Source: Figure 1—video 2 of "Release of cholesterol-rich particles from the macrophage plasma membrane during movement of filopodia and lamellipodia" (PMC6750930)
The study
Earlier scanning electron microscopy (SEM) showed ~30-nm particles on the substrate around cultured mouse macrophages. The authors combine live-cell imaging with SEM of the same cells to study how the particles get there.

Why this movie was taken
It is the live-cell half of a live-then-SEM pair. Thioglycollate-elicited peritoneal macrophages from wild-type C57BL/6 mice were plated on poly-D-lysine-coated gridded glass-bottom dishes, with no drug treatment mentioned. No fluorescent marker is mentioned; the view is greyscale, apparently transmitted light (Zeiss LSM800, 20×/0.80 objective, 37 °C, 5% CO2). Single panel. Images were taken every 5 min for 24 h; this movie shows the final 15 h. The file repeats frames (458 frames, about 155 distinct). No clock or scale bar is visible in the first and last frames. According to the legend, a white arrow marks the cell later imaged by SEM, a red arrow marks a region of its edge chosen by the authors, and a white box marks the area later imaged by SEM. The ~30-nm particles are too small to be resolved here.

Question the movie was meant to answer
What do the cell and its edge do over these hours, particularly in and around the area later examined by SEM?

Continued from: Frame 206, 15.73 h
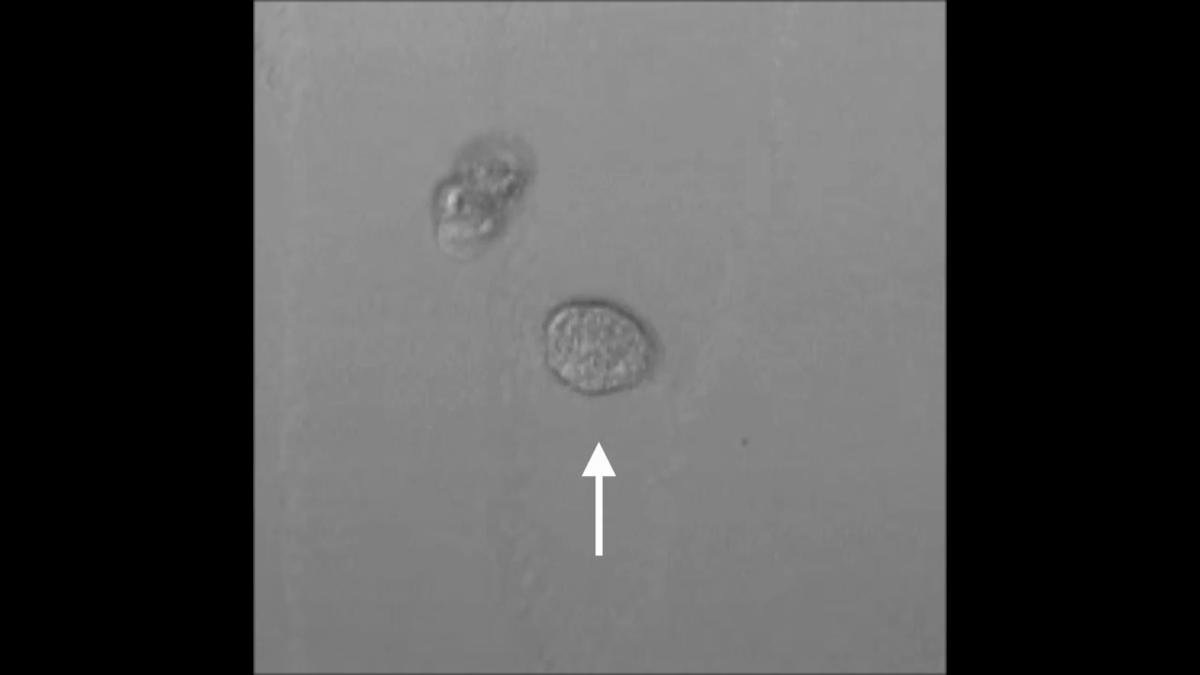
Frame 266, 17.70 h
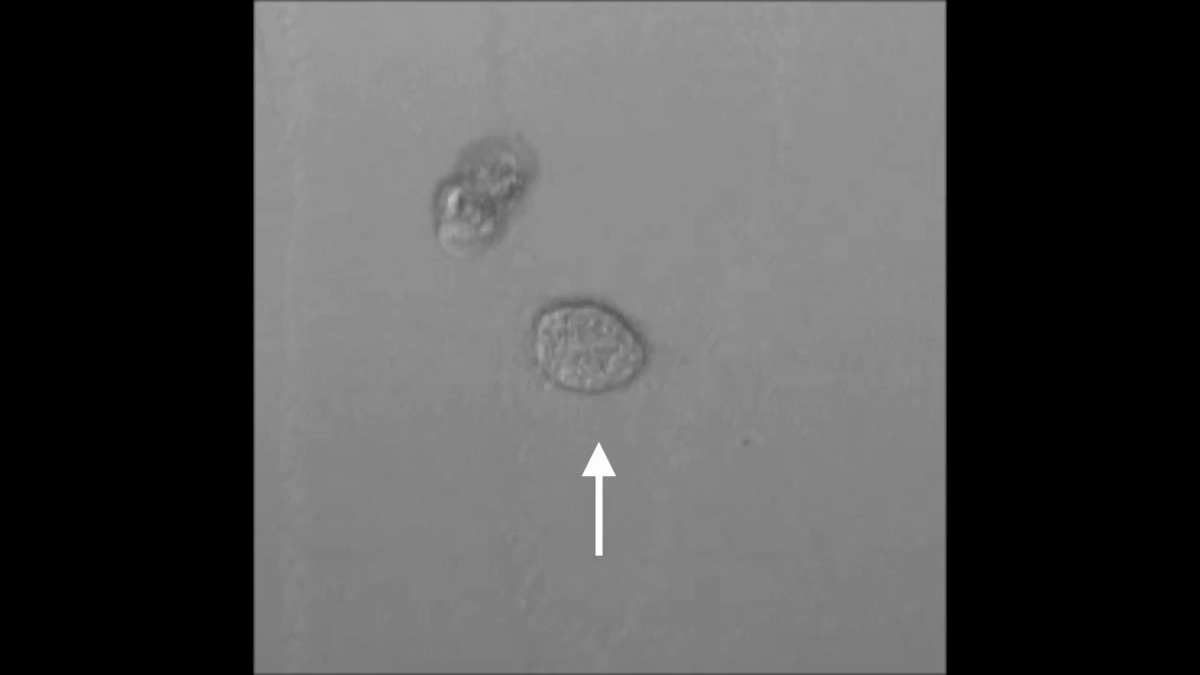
The target macrophage keeps rocking, and its neighbour-facing lamella stays active through swings in both directions. The body creeps to the far side until about 16.3 h, swings about a tenth of its diameter toward the neighbour by 16.39 h, and is back within one frame. It then stays slightly farther from the neighbour until about 17.1 h, with faint curved ruffles beyond the neighbour-facing flank at 16.68, 16.91 and 17.04 h. From 17.11 h it swings onto that flank, returns by 17.21 h, swings again by 17.37 h and returns again by 17.40 h, when a broad, thin border is visible ahead of it. By 17.70 h it has moved more than a tenth of its diameter toward the neighbour once more.

Ruffles appear before these swings, which would fit actin assembly laying down an adherent sheet before actomyosin draws the body over it. They also appear when the body is swinging back, so the order is weak evidence for a cause.

The far strip is repeatedly cleared of thick body and covered again, and a thin lamella could still lie there. Tiny beads along the near margin at 17.70 h are probably small ruffles or blebs. The neighbour remains anchored.

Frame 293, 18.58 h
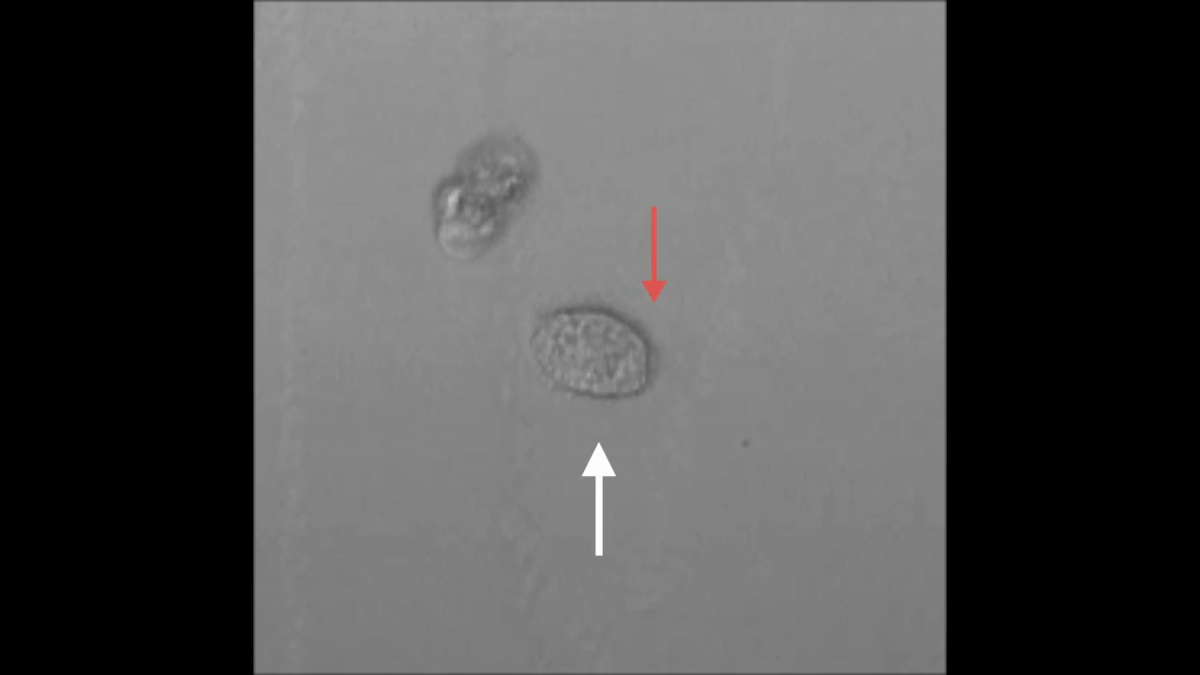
The target macrophage stays anchored but stretches slightly along the axis running from its neighbour-facing flank to its far flank. Both ends keep remodelling. At 17.86 h the far end draws out into a short point, which rounds off by 17.99 h, probably a brief protrusion or an adhesion under tension that then let go. Faint beads and arcs lie beyond the neighbour-facing flank from 17.99 h and vary until 18.45 h, consistent with more ruffling of the thin lamella there. By 18.58 h that flank has a softer, tapered margin, while the far margin is straighter with a sharper corner, suggesting actomyosin tension between adhesions.

The red arrow now marks the authors' chosen edge region, on the far shoulder. There the thick body ends in a narrow fringe, and no broad sheet or clear retraction is visible yet. Thin membrane may still lie beyond it, so the marked strip cannot be called exposed substrate. The neighbour stays anchored.

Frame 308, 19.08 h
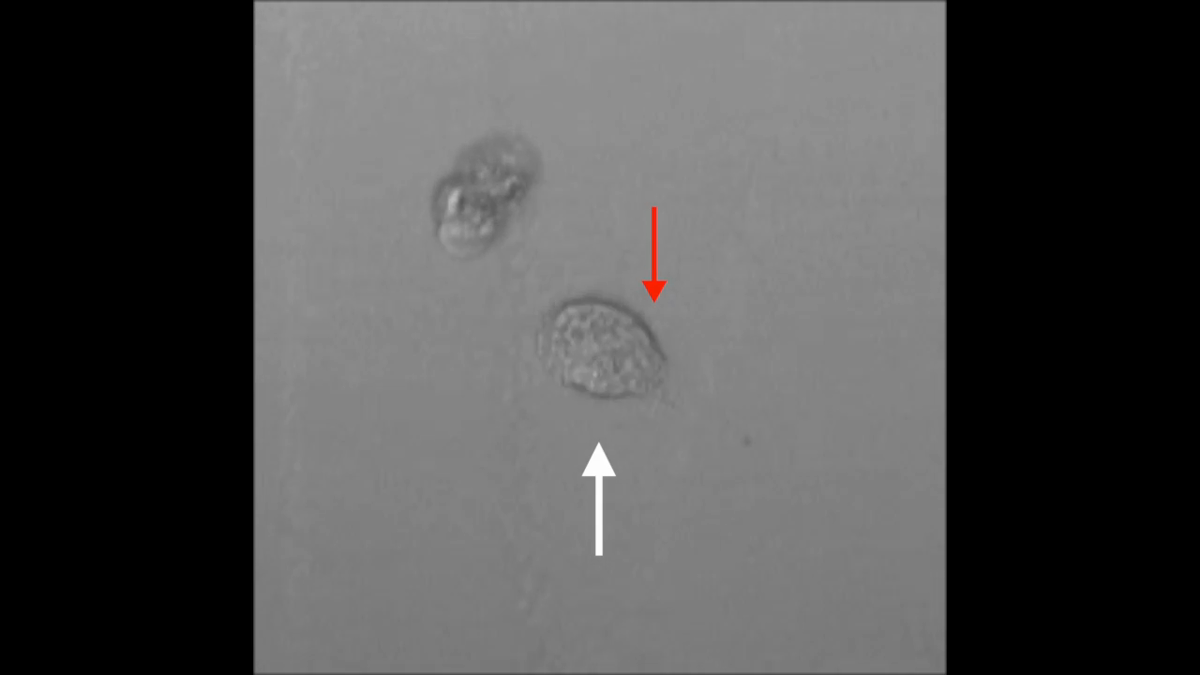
The target macrophage rocks away from its neighbour again, carrying its body toward the edge region marked by the red arrow. Most of the shift, about a tenth of a cell diameter, occurs between 18.65 and 18.85 h, while the neighbour and the substrate speck barely move. A narrow crescent borders the far margin at 18.75 h, and by 18.85 h the body bulges to a blunt point there. That order suggests a small actin-driven protrusion followed by actomyosin drawing the body over it, although the crescent could be partly edge shading.

The far end rounds at 18.91 h, then tapers into a frayed corner by 18.98 h. By 19.08 h faint streaks extend beyond it, probably ruffled lamella or fibres under tension, while the shoulder beneath the red arrow is straighter. The marked region is therefore gaining cell contact, not being exposed. Behind the body, faint arcs at 18.91 h and a low fringe at 19.08 h suggest that thin membrane still covers part of the vacated strip.

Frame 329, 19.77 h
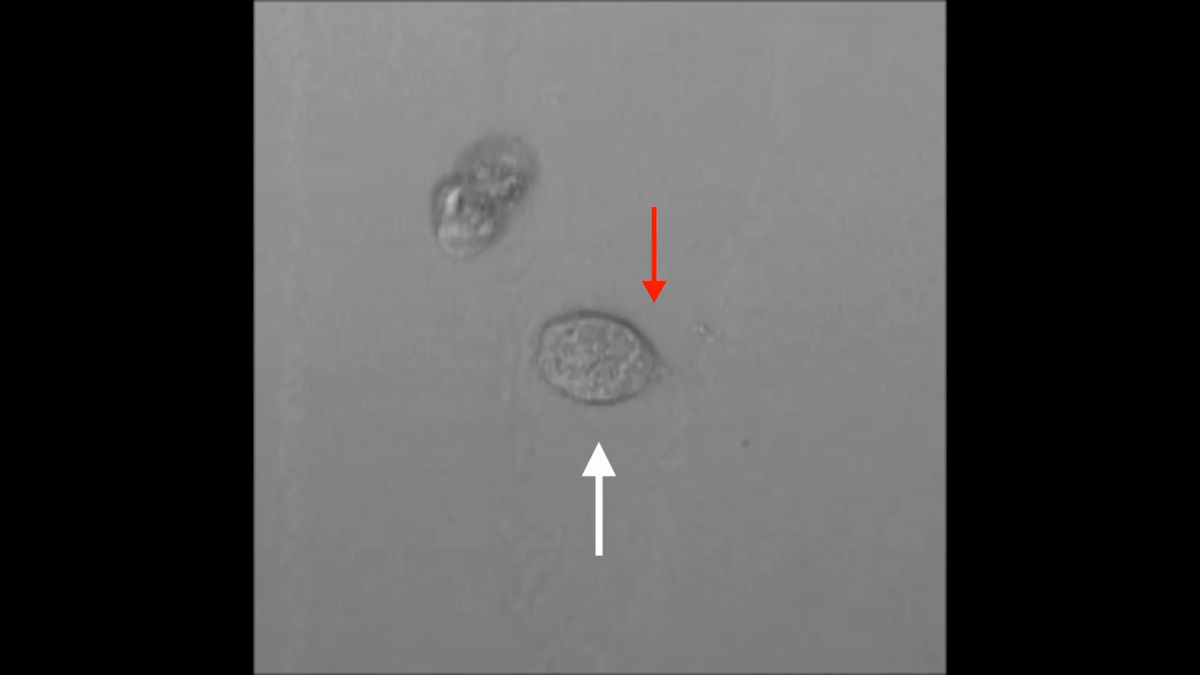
The target macrophage pulls its thick body back from the region under the red arrow, reversing the gain in contact I described at 19.08 h. Its frayed far corner rounds off by 19.18 h. The body then slides about a tenth of its diameter toward the neighbour by 19.31 h, and faint streaks reappear at the far corner as it swings back by 19.44–19.54 h. Between 19.63 and 19.77 h the whole body shifts about a tenth of its diameter sideways, away from the red arrow and toward the open substrate. The margin therefore withdraws along that entire side, not only at the marked shoulder. Meanwhile the far end sharpens to a small fringed point that reaches slightly farther out, probably because an adhesion there still holds as actomyosin moves the body.

Faint arcs lie beyond the neighbour-facing flank at 19.63 h and fade by 19.77 h, consistent with more lamellar ruffling. At 19.77 h a small irregular structure appears beyond the marked shoulder, nearly half a cell diameter out. It could be a ruffle on a sheet too thin to see, or debris, so withdrawal of the body does not prove that this strip is exposed. The neighbour stays anchored.

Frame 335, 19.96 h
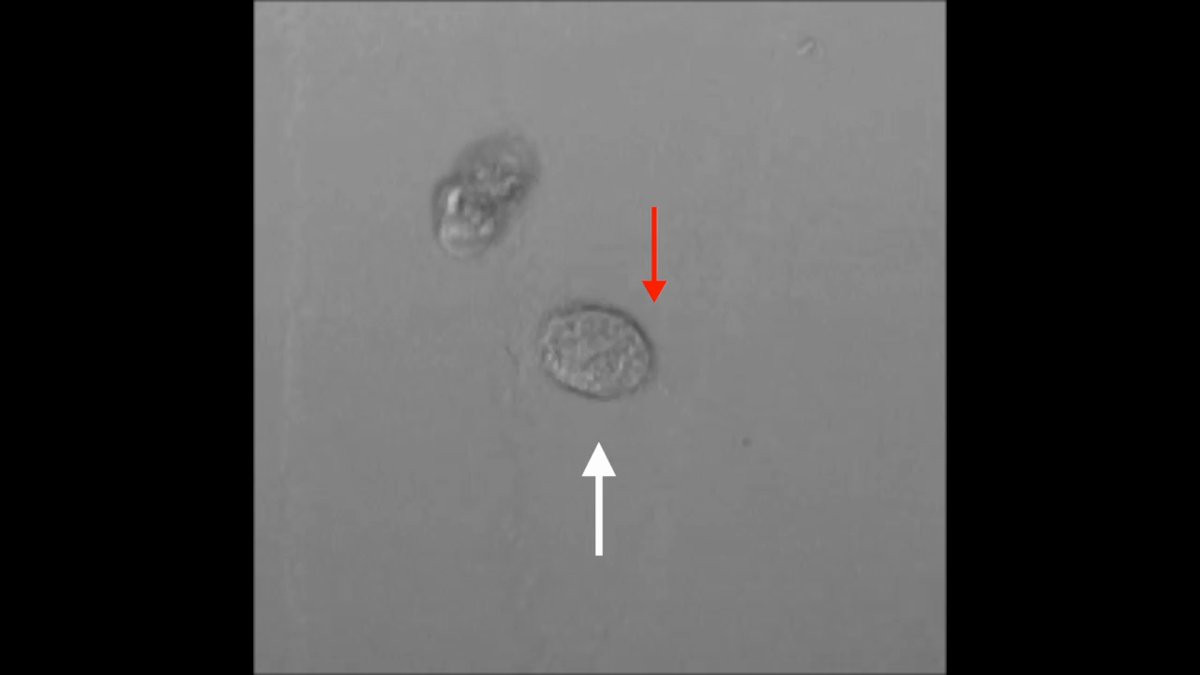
The target macrophage lets go of its far corner and pulls it in. The fringed point of 19.77 h is gone by 19.86 h, while the margin nearest the neighbour hardly moves, so the cell shortens from one end instead of sliding as a whole. That fits release of the adhesion I suggested was holding the point, with actomyosin tension rounding the body. By 19.96 h the far margin has regained part of that distance as a smooth curve. A tiny fleck lies close to the former tip at 19.86 h and a faint trace persists there at 19.96 h, perhaps a retraction fibre or thin membrane still attached.

On the neighbour-facing flank, a fine curved line about a third of a diameter out at 19.96 h suggests renewed lamellar ruffling. The irregular structure beyond the marked shoulder has vanished and similar flecks appear far from any cell, so it was more likely drifting debris than the ruffle I considered.

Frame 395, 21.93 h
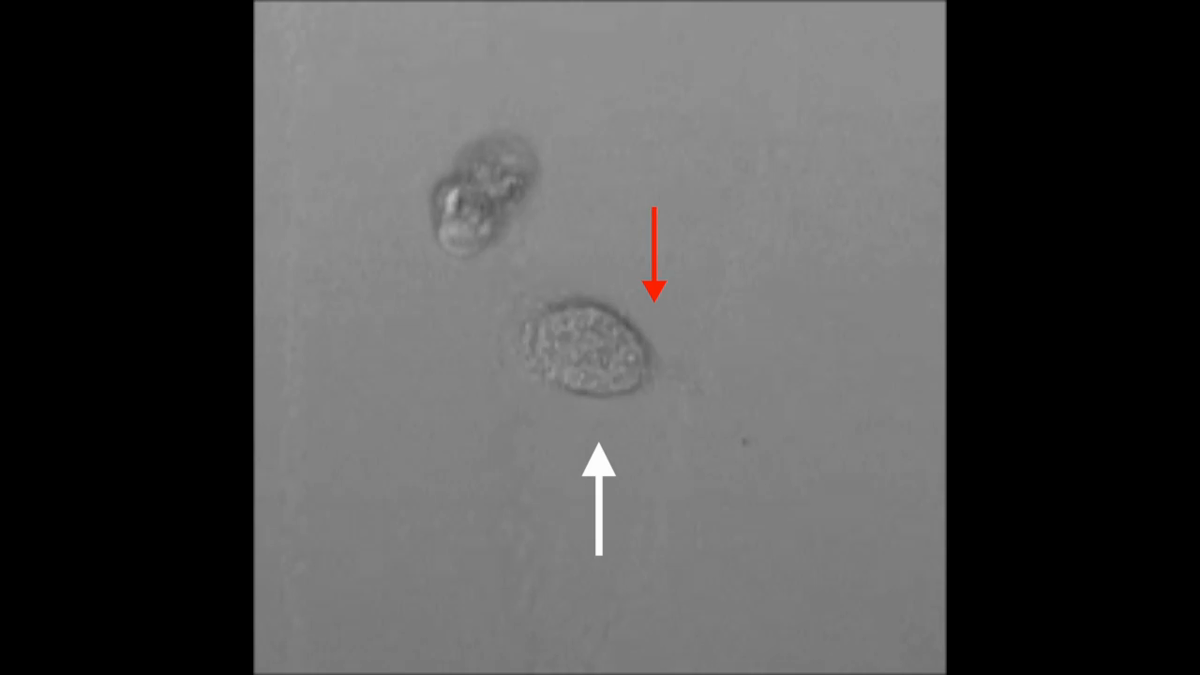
The target macrophage stretches toward its neighbour while its far end stays tethered. Until about 20.6 h the body keeps its shape but continues to rock by up to about an eighth of its diameter between frames. A thin lip then appears outside the thick margin on the far shoulder, below the red arrow, and is clearest at 21.28 h. By 21.60 h the lip is less distinct and the body has swung about a seventh of its diameter toward the neighbour. By 21.93 h the far margin has largely returned, but the neighbour-facing margin stays advanced, leaving the cell about a sixth of a diameter longer than at 19.96 h. That margin is now soft and granular, with a faint edge beyond it, probably a spreading lamella into which cytoplasm has flowed.

The marked shoulder is straighter and tapers to the far corner, consistent with actomyosin tension pulling on an adhesion that still holds. Fine lines beyond that end at 20.62 and 21.60 h could be retraction fibres or a thin lamella. The wispy texture farther out at 21.93 h is a fixed mark on the substrate and says nothing about membrane, so whether the marked strip is exposed remains unproven. The neighbour stays anchored.

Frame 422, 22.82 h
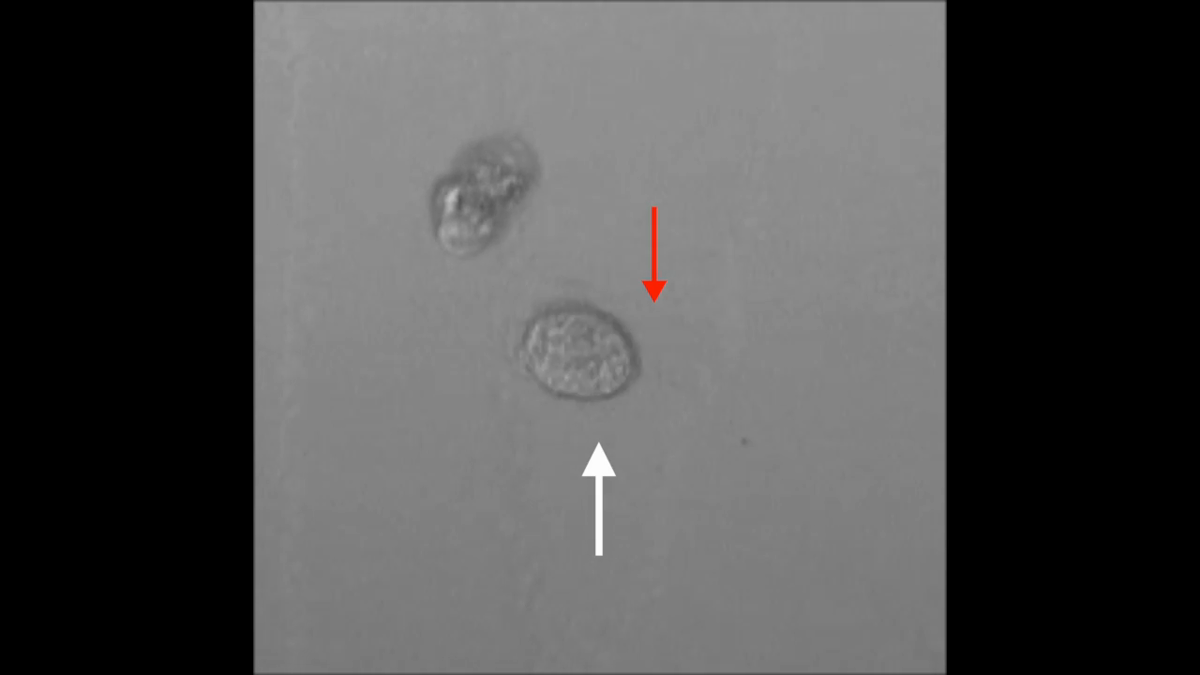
The target macrophage gives up its stretch, leaves a broad lamella behind the retreating cytoplasm, then withdraws its far end from the region under the red arrow. The soft, granular neighbour-facing margin lasts until 22.06 h. At 22.13 h the thick body has drawn back and a thin, rounded sheet joins it on that flank, its continuous border about a third of a cell diameter out. This directly supports a lamella that stays on the substrate side after the granular cytoplasm has left. By 22.23 h the body is compact and sharply outlined, and the sheet is faint. Cytoplasmic spread there was therefore brief, probably reversed by cortical actomyosin tension. Flecks and faint arcs beyond that flank at 22.23–22.39 h suggest that thin membrane remains and ruffles.

The far end draws out into a short point at 22.39 h, probably held by an adhesion. Between 22.52 and 22.82 h the body slides about a tenth of its diameter toward the neighbour, and the far end becomes a blunt curve. Faint streaks beyond it at 22.65 h, probably retraction fibres or thin membrane, are barely visible by 22.82 h. The thick body has cleared a strip beside the marked shoulder, but a fainter sheet could still cover it. The neighbour stays anchored.

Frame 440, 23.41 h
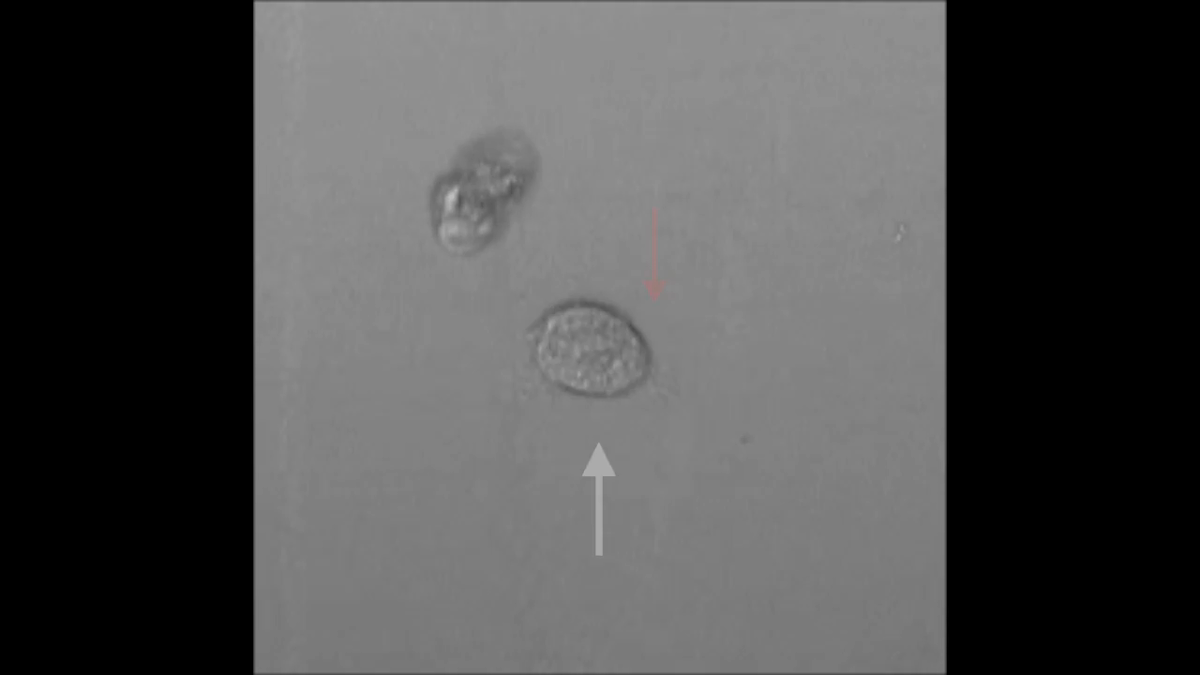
The target macrophage reverses the withdrawal of 22.82 h and keeps rocking. Its body slides away from the neighbour by nearly a tenth of its diameter by 23.02 h, drifts back by 23.31 h, then returns to the far side within about six minutes. The neighbour stays in place. The strip beside the red arrow is therefore covered and uncovered repeatedly by thick cytoplasm, not permanently vacated.

The marked shoulder straightens from 23.21 h and the far end becomes angular by 23.31 h, probably as actomyosin pulls against a remaining adhesion; it is rounder again at 23.41 h. Wispy lines beyond this corner at 23.31 h lie where the body had just withdrawn, fitting retraction fibres or ruffled lamella.

Faint arcs surround the neighbour-facing flank at 22.92 and 23.11 h, so thin membrane probably persists there. The small tag on that margin at 23.41 h may be membrane still held as the body pulls away, or a new ruffle. Whether either strip becomes bare substrate remains unresolved.

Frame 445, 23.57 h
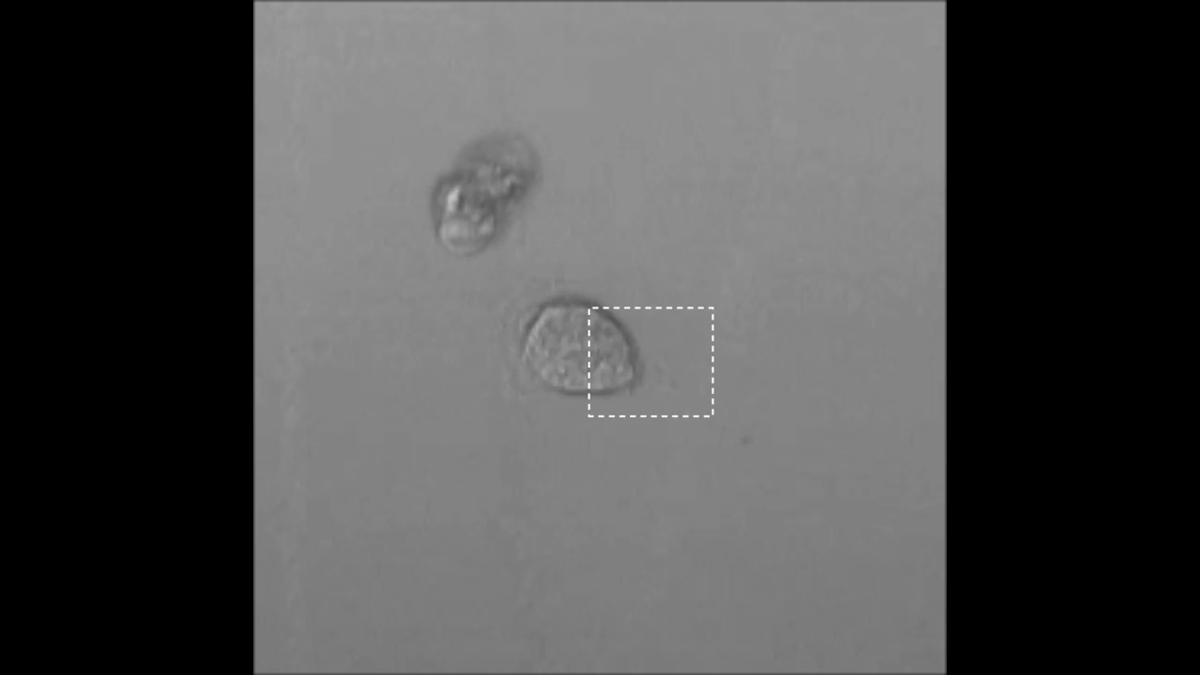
The target macrophage swings toward its neighbour again, withdrawing thick cytoplasm from part of the area now boxed for SEM. In a single step of about five minutes, both margins shift by roughly a tenth of the cell's diameter, while the neighbour and substrate speck stay put. The oval body becomes dome-shaped, with a straight side facing the open substrate that ends in a corner inside the box. Actomyosin tension between remaining adhesions probably holds that line.

A faint curved border now follows the neighbour-facing flank, where the small tag sat at 23.41 h. The tag was therefore more likely part of a ruffling lamella, with the body then drawn toward it, than membrane left behind.

The box spans the far half of the cell and substrate well beyond it. At 9 h the thick body covered nearly half of the box and reached about two-thirds of the way across; now it covers roughly a quarter. The rocking body has thus visited and left a strip about a quarter of a cell diameter wide, and contact farther out would have required thinner membrane. The wispy texture toward the box's outer corner is mostly a fixed substrate mark. It shows no membrane there, though a flat sheet could still be missed, so even the vacated strip may not be bare.

